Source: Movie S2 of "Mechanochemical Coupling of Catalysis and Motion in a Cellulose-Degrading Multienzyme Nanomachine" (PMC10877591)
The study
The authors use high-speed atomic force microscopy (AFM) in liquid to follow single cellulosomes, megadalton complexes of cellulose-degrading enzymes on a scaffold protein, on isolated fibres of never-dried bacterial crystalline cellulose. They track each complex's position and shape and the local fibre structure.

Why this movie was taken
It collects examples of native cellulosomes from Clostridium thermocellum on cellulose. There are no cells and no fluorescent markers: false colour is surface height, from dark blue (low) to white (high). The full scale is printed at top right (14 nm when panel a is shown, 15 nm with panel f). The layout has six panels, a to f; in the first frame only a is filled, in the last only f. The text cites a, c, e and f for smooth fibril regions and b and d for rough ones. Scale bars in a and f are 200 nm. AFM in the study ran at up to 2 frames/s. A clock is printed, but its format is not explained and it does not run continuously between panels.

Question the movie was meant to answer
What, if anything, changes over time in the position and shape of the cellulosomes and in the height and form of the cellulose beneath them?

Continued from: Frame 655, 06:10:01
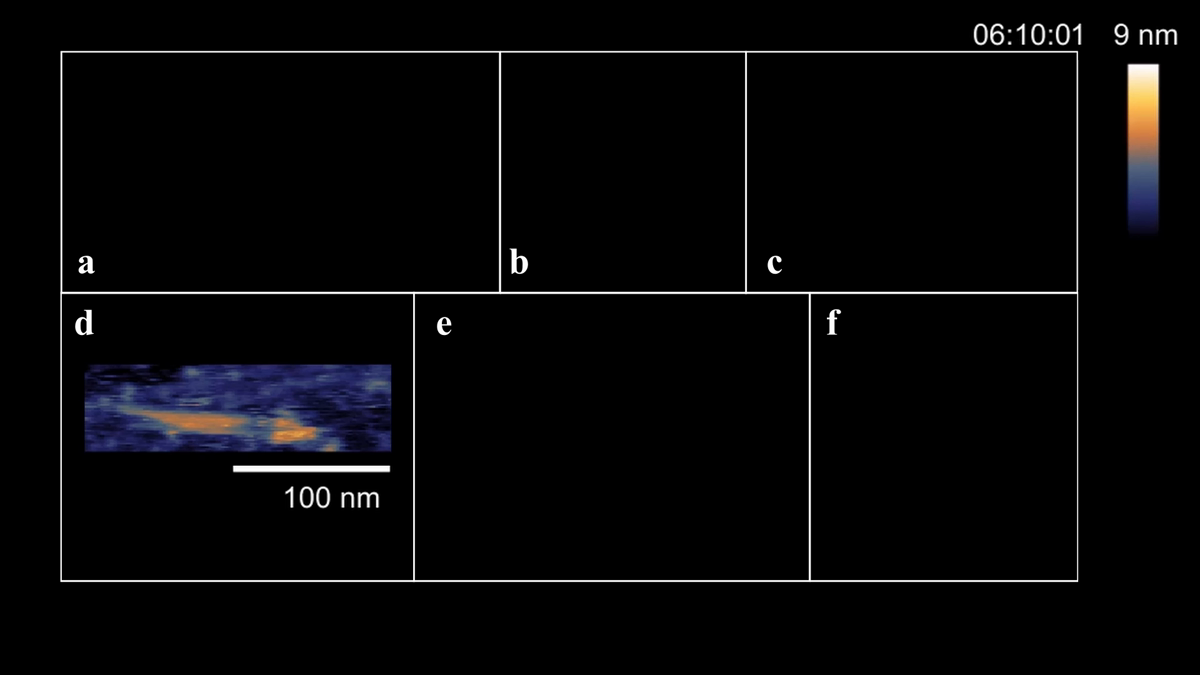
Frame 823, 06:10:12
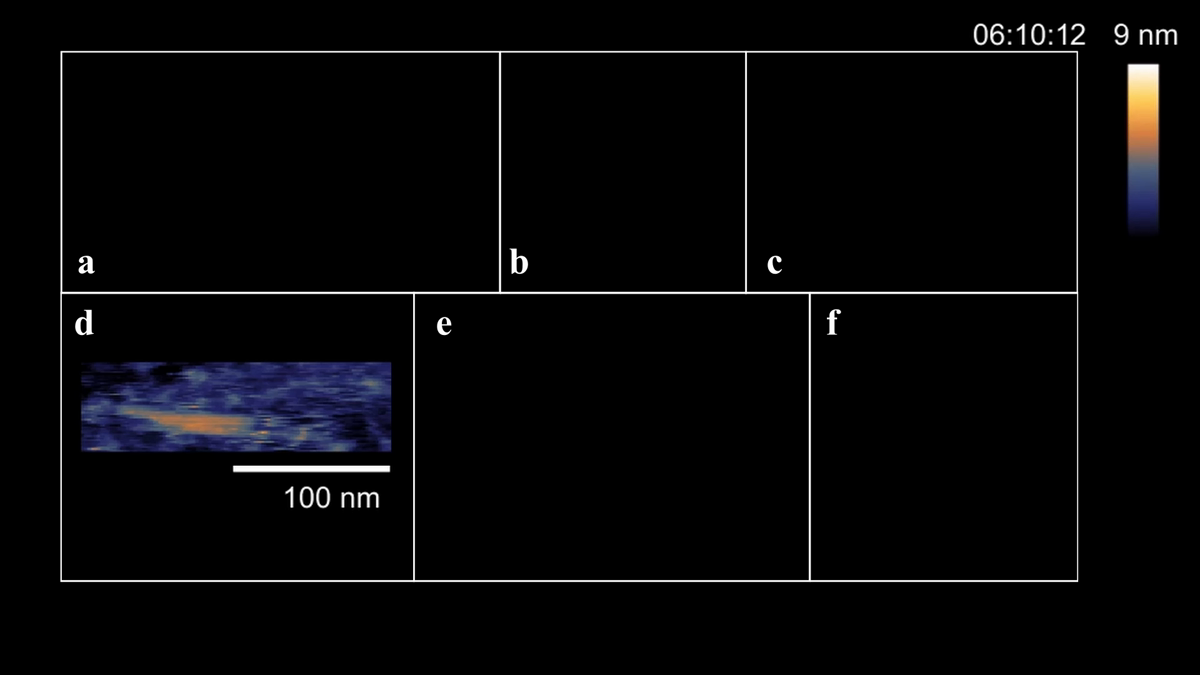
The flexible body, probably a cellulosome, reshapes once more and then lets go, leaving the neighbouring cellulose fibril essentially unchanged. At 06:10:02 it swells to about 30-35 nm across and rises toward the top of the 9 nm scale; by 06:10:04 it has drawn in to a compact peak about 20 nm wide. It breaks into a low, ragged patch by 06:10:06, and only streaks remain from 06:10:08. The body regathered after its earlier collapse but not after this one.

This sequence fits an assembly rearranging on its linkers as its contacts fail. From other work, cellulosomes dissociate from bacterial cellulose slowly and about half do not dissociate measurably (PMC13010264), so the tip may well have helped, or this complex was held by few contacts. The lingering streaks could be a tethered remnant, brief rebinding or loose cellulose chains.

The body's centre stays some 25-30 nm from the fibril's blunt end, so its approach does not continue. That end does not retreat and the fibril keeps its height. This visit, roughly 15 s long, looks like binding, reshaping and release without detectable digestion, although removal of a few chains would be hard to see here.

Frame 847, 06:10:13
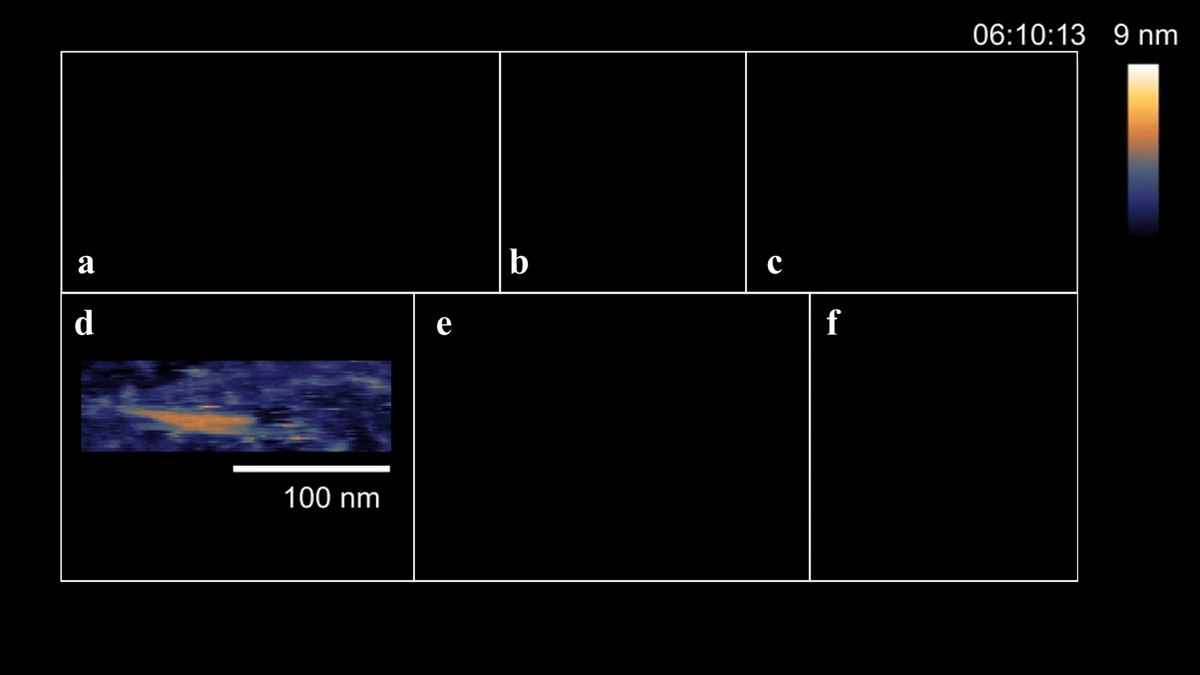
No cellulosome re-establishes itself on the cellulose in this last second, and the fibril is unchanged: it keeps its length of roughly 85 nm, its mid-scale height and the position of its blunt end. Beyond that end, the low material still shows only brief, scan-line-thin high points that shift from one image to the next. One taller streak touches the blunt end partway through and is gone in the next image, so it is too short-lived to count as binding or as an attack on the end.

Such flickers probably come from something mobile on the timescale of a scan, such as a tethered enzyme arm, a complex touching down without gripping, or a loose glucan chain; tip noise at the fibril's step could add to them. The release described before therefore holds so far, and the blunt end still behaves like a pre-existing break rather than an active digestion front, although one second is too short to exclude slow cutting.

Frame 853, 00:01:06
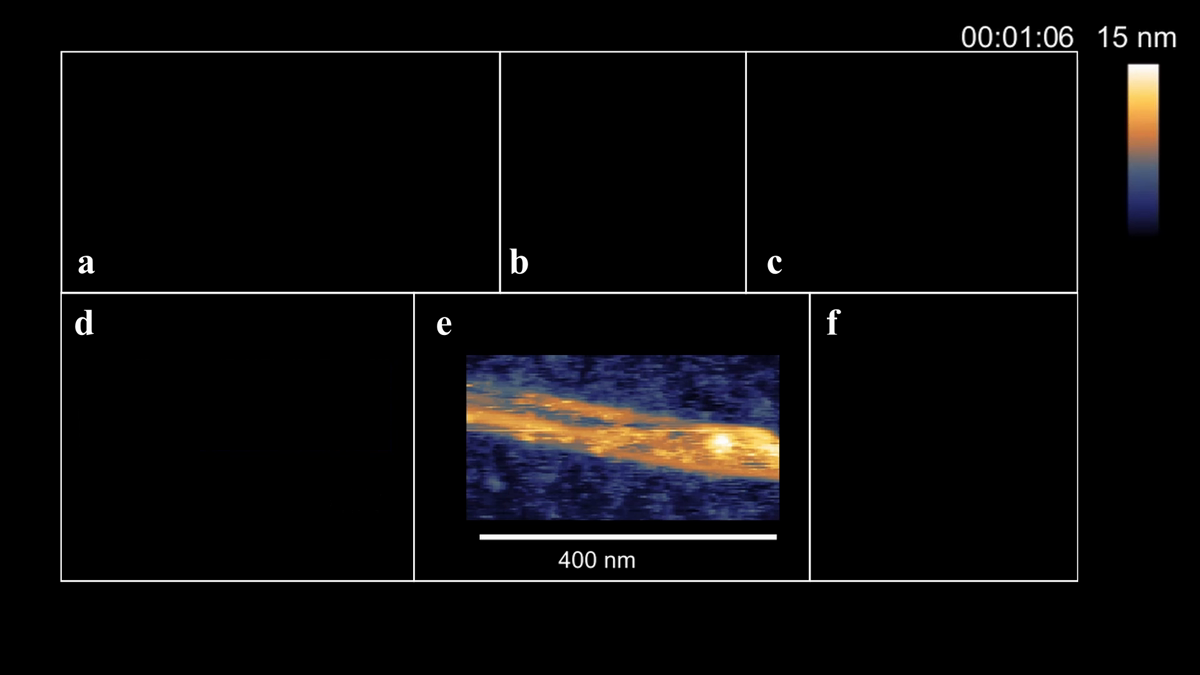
The view switches to a fifth recording, so its difference from panel d is not a change over time. Here the cellulose, in a region the text calls smooth, is a thick bundle about 60-70 nm wide and some 9-11 nm high on the new 15 nm scale. Toward one end it opens into two strands with a lower groove between them, probably neighbouring fibrils that are only partly joined. An enzyme could have cut that groove, but one frame cannot tell this from native bundling.

One compact, rounded body about 25-35 nm across sits on the broad, undivided part, reaching the top of the scale, at least 4 nm above the cellulose. Its size and isolation make it a good cellulosome candidate, better defined than panel c's bodies. Taller cellulose, or a second complex, lies just beyond it at the broad end. Steady travel along the fibrils, with cellulose lowering behind, would indicate processive digestion; a fixed position would suggest a stalled or simply anchored complex.

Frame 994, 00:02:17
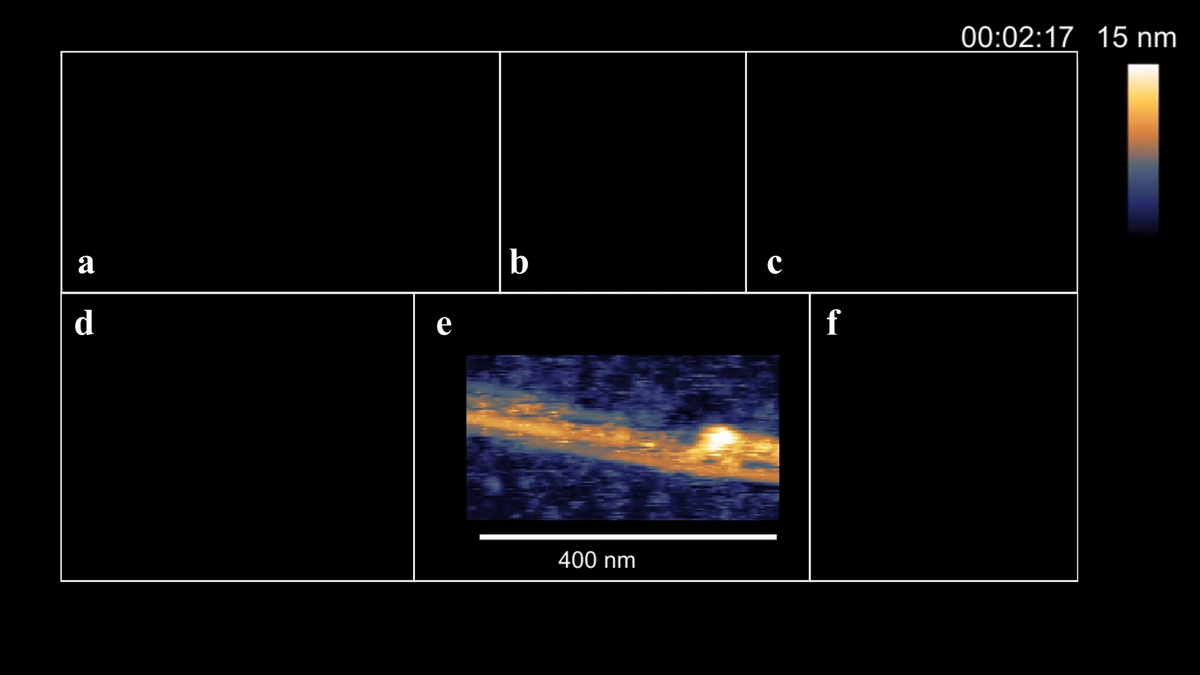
A second body, probably a cellulosome, travels along one of the two strands to the resident complex, and the strand disappears in its wake. It is first distinct at 00:01:17, moves about 60 nm by 00:01:28 and another 20 nm by 00:01:33, and has joined the resident's side by 00:01:44, roughly 165 nm in 27 s. It makes 4-5 nm/s at first and 7-8 nm/s over the last stretch. This one-way movement along the strand argues against free diffusion and fits processive cutting, about four to eight cellobiose lengths per second.

At each point the strand keeps its height until the body arrives and loses it soon afterwards, falling from 8-9 nm to about 5-6 nm, while its neighbour stays near 10 nm. Just before the resident it drops almost to background, opening a notch in the bundle. Surface chains or a whole thin fibril have therefore probably been removed, though peeling of a loosened fibril as the body passes remains possible.

A small projection already lies on this strand beside the resident from 00:01:22, so the traveller may have met a third complex or a cellulose bump there. The resident stays put until the encounter, when an elongated, taller mass forms, later rounding up without clear travel. The complexes may be jammed or stacked. A dip near the resident at 00:01:17 suggests the part I called undivided also contained both strands.

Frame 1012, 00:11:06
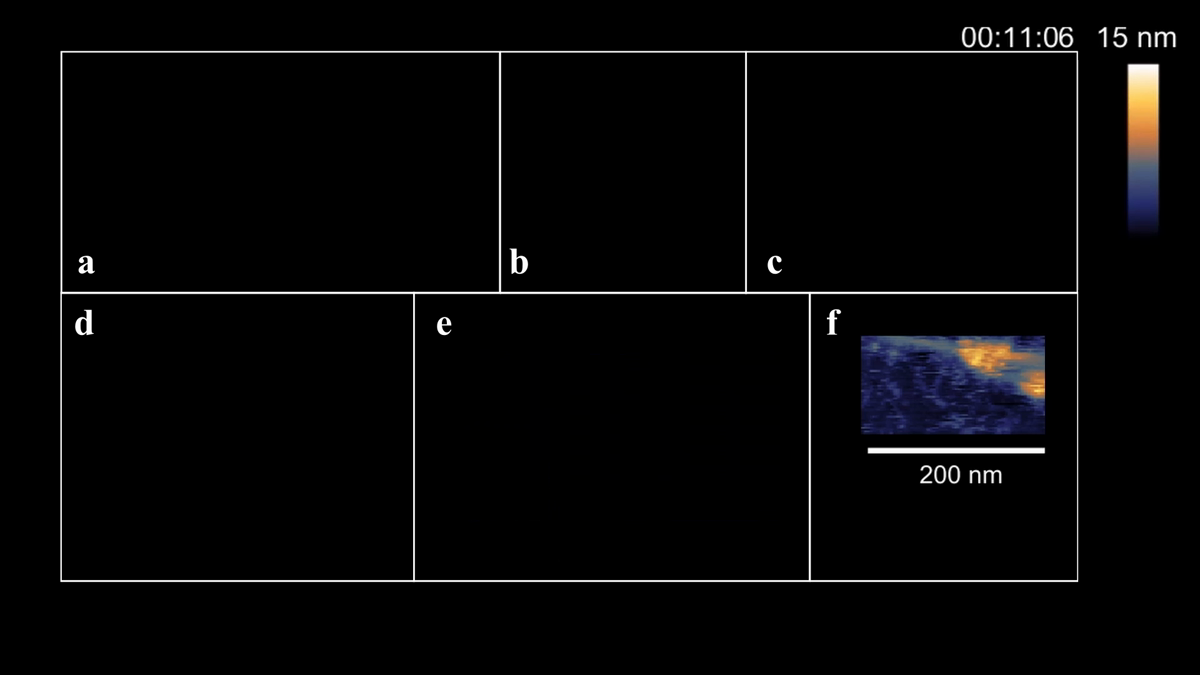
The view switches to a sixth recording, so its difference from panel e is not a change over time. Only the edge of a cellulose fibre is in view, in a region the text calls smooth. Its exposed part is low, roughly 5-6 nm on the 15 nm scale, and continues past the taller material as a broader band of similar or slightly greater height.

On this fibre sits an irregular body about 50-60 nm long and 30-40 nm wide, rising to perhaps 10-12 nm, and a second tall body is cut off by the image border. Both are probably cellulosomes, the first spread on its flexible linkers or made of two neighbours, because it is broader and less peaked than panel e's resident. Thicker remaining cellulose could look similar.

The thin fibre on one side of the first body could be a path already digested or simply a native thin fibril. Travel of the body with fresh lowering behind it would favour digestion; one frame shows neither.

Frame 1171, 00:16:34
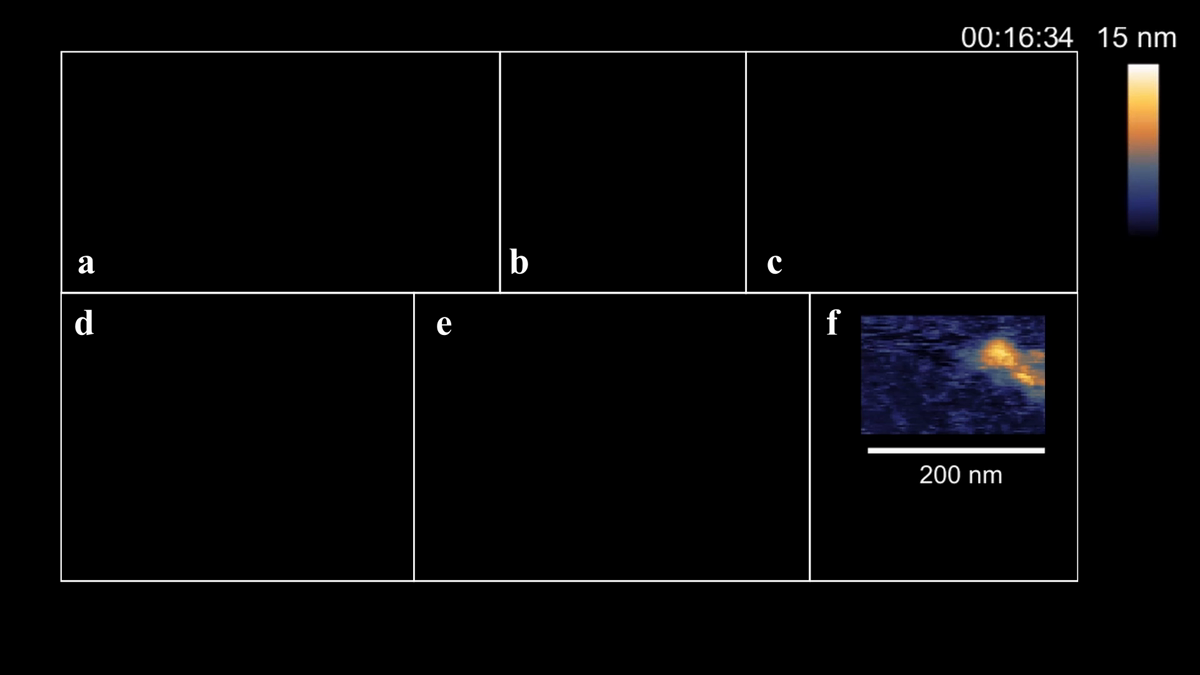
A tall body, probably a cellulosome, travels down the thin cellulose fibre, removes it and joins the spread first body; the fibre end then keeps retreating more slowly with the joined mass. The newcomer is on the thin fibre by 00:11:22 and moves about 100 nm by 00:13:12, near 0.9 nm/s. It stretches to roughly 50-60 nm around 00:12:00-00:12:06 and gathers into a compact peak by 00:12:28. Ahead of it the fibre stays 5-6 nm high, while behind it little or nothing remains above background. This tight link between passage and loss favours processive digestion, though a fibril peeled off as the body passes would look similar.

From 00:13:12 a separate peak of the first body persists about 25 nm ahead and is no longer distinct by about 00:13:55. The cellulose end then recedes about 40 nm in all from 00:13:12 to 00:16:34, averaging 0.2 nm/s and faster in the first half. More chains to remove in the thicker bundle, or obstruction by the first complex, could explain the slowing. The mass rounds up and peaks around 00:14:45, then lowers, probably through linker rearrangement or crowding.

The second tall body by the border shifts only about 10 nm, and toward the retreating end rather than along with it, so drift cannot explain the advance.

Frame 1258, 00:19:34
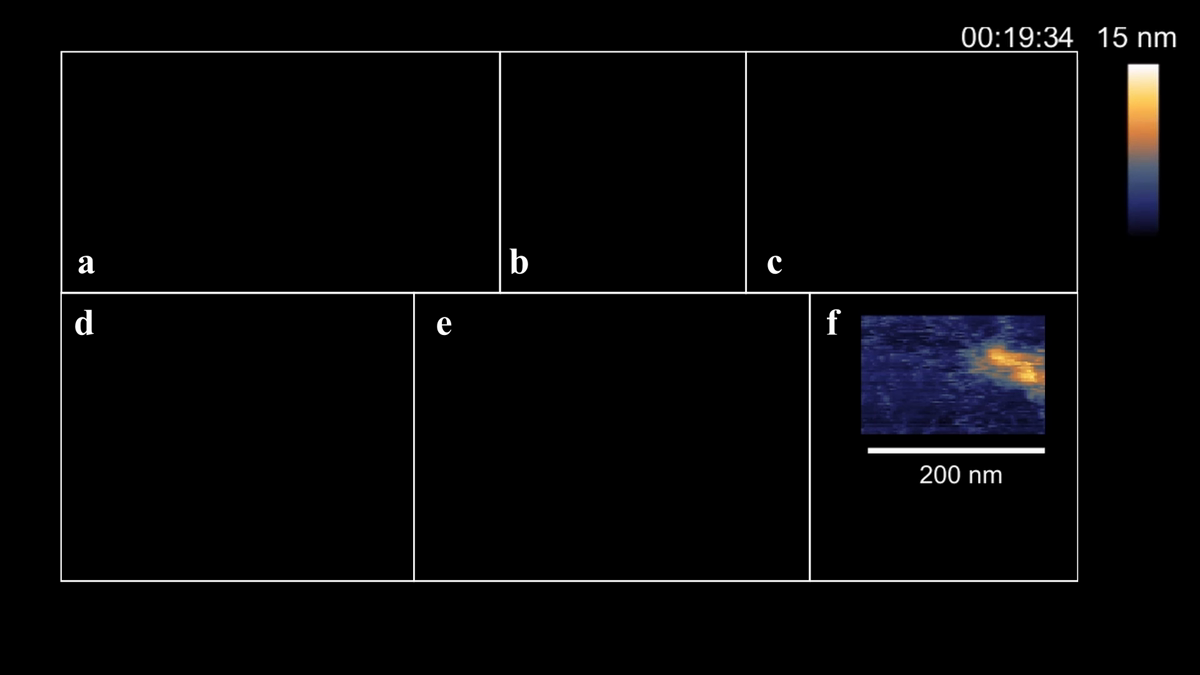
The probable cellulosome at the cellulose end has stopped advancing but keeps changing shape. Its peak wanders within about 10 nm for three minutes without net progress, whereas the end's earlier average retreat of 0.2 nm/s would have carried it about 35 nm, and the fibre end shows no clear further retreat. Substantial erosion has therefore paused, although removal of a few chains would escape detection.

The body gathers into a tall, compact peak at 00:17:01, lowers by 00:17:34 and becomes ragged by 00:18:01. By 00:19:34 it forms an elongated mass with the second tall body, whose nearest peak has come about 15 nm closer and now lies about 40 nm away. This second rise and fall shows that the shape changes are at least partly reversible and can occur without travel, as expected if enzymes rearrange on flexible scaffoldin linkers.

The stall may reflect obstruction by the neighbour, tougher cellulose or loss of productive chain engagement; in bulk reactions, cellulosomes are thought to become trapped on cellulose in an inactive state (PMC13010264). The link between the bodies comes and goes, so stable merging is unproven; baseline changes also limit exact height comparisons.

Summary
Cellulosomes hold endo- and exoglucanases together on a flexible scaffoldin that grips crystalline cellulose, so neighbouring chains can be cut at one spot. Six separate recordings show probable complexes behaving differently. In panel a, bodies follow one another along the same strand: two at about 2 nm/s (05:45:50-05:46:39), a third at 1.5 nm/s (05:48:35-05:49:31), and the one parked at the fork, which resumes (05:49:38-05:50:48). The upper strand lowers in stages behind them. In b, the fibre breaks beside a fixed crest at 02:34:14 and a compact body there shifts slightly and is gone by 02:35:19. In c, one body leaves and another moves 65 nm at 1.5 nm/s (05:01:33-05:02:17), loosening until it disappears; the ridge survives. In d, a body appears, reshapes and releases within roughly 15 s (06:09:52-06:10:08), without detectable digestion. In e, a body moves at 4-8 nm/s to a resident by 00:01:44, and its strand vanishes behind it. In f, a body removes a thin fibre at 0.9 nm/s (00:11:22-00:13:12), joins another, and the end retreats at 0.2 nm/s until 00:16:34, then stalls while the mass keeps reshaping.

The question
Largely answered for position and shape, partly for cause. Position: bodies travel one way along fibres in a, c, e and f, shift briefly in b and d, and stall in a, e and f. Shape: bodies alternately stretch along the fibre and gather, while travelling (a, c, f) and while nearly still (d, late f). Cellulose: it lowers just after a body passes in a, e and f, while neighbouring cellulose keeps its height; it breaks in b, dips locally in c and hardly changes in d. This timing ties the loss to the bodies. Height cannot identify cellulosomes or prove catalysis, and peeling by the tip or by a passing body is not excluded.

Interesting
1. Speed ranges from 0.2 to about 8 nm/s, and in f it falls from 0.9 to 0.2 nm/s when the body passes from a thin fibre to a thicker, occupied bundle. More chains per nanometre may slow progress. Low confidence, because thickness and crowding change together. Test: plot speed against fibre cross-section for many complexes, with cellobiose inhibition and enzyme-free scanning as controls.

2. Progress stops beside another tall body in e (00:01:44) and f (after 00:16:34), so complexes may obstruct one another; yet the body at the fork in a pauses about three minutes and restarts without contact. Moderate confidence in the stalls, low in the cause; tougher cellulose, or trapping in an inactive bound state as proposed from bulk work (PMC13010264), could also explain them. Test: vary cellulosome concentration and compare pauses with and without neighbours, using correlated single-molecule fluorescence.

3. Stretching and gathering may be how a complex advances, with leading enzymes reaching forward on flexible linkers before the rest follow. But late in f the body also reshapes without travel, and in c and d loosening precedes loss. Moderate confidence in reshaping, low in function. Test: compare step timing with elongation, using scaffoldins with shortened linkers and catalytically inactive complexes, at several tip forces.

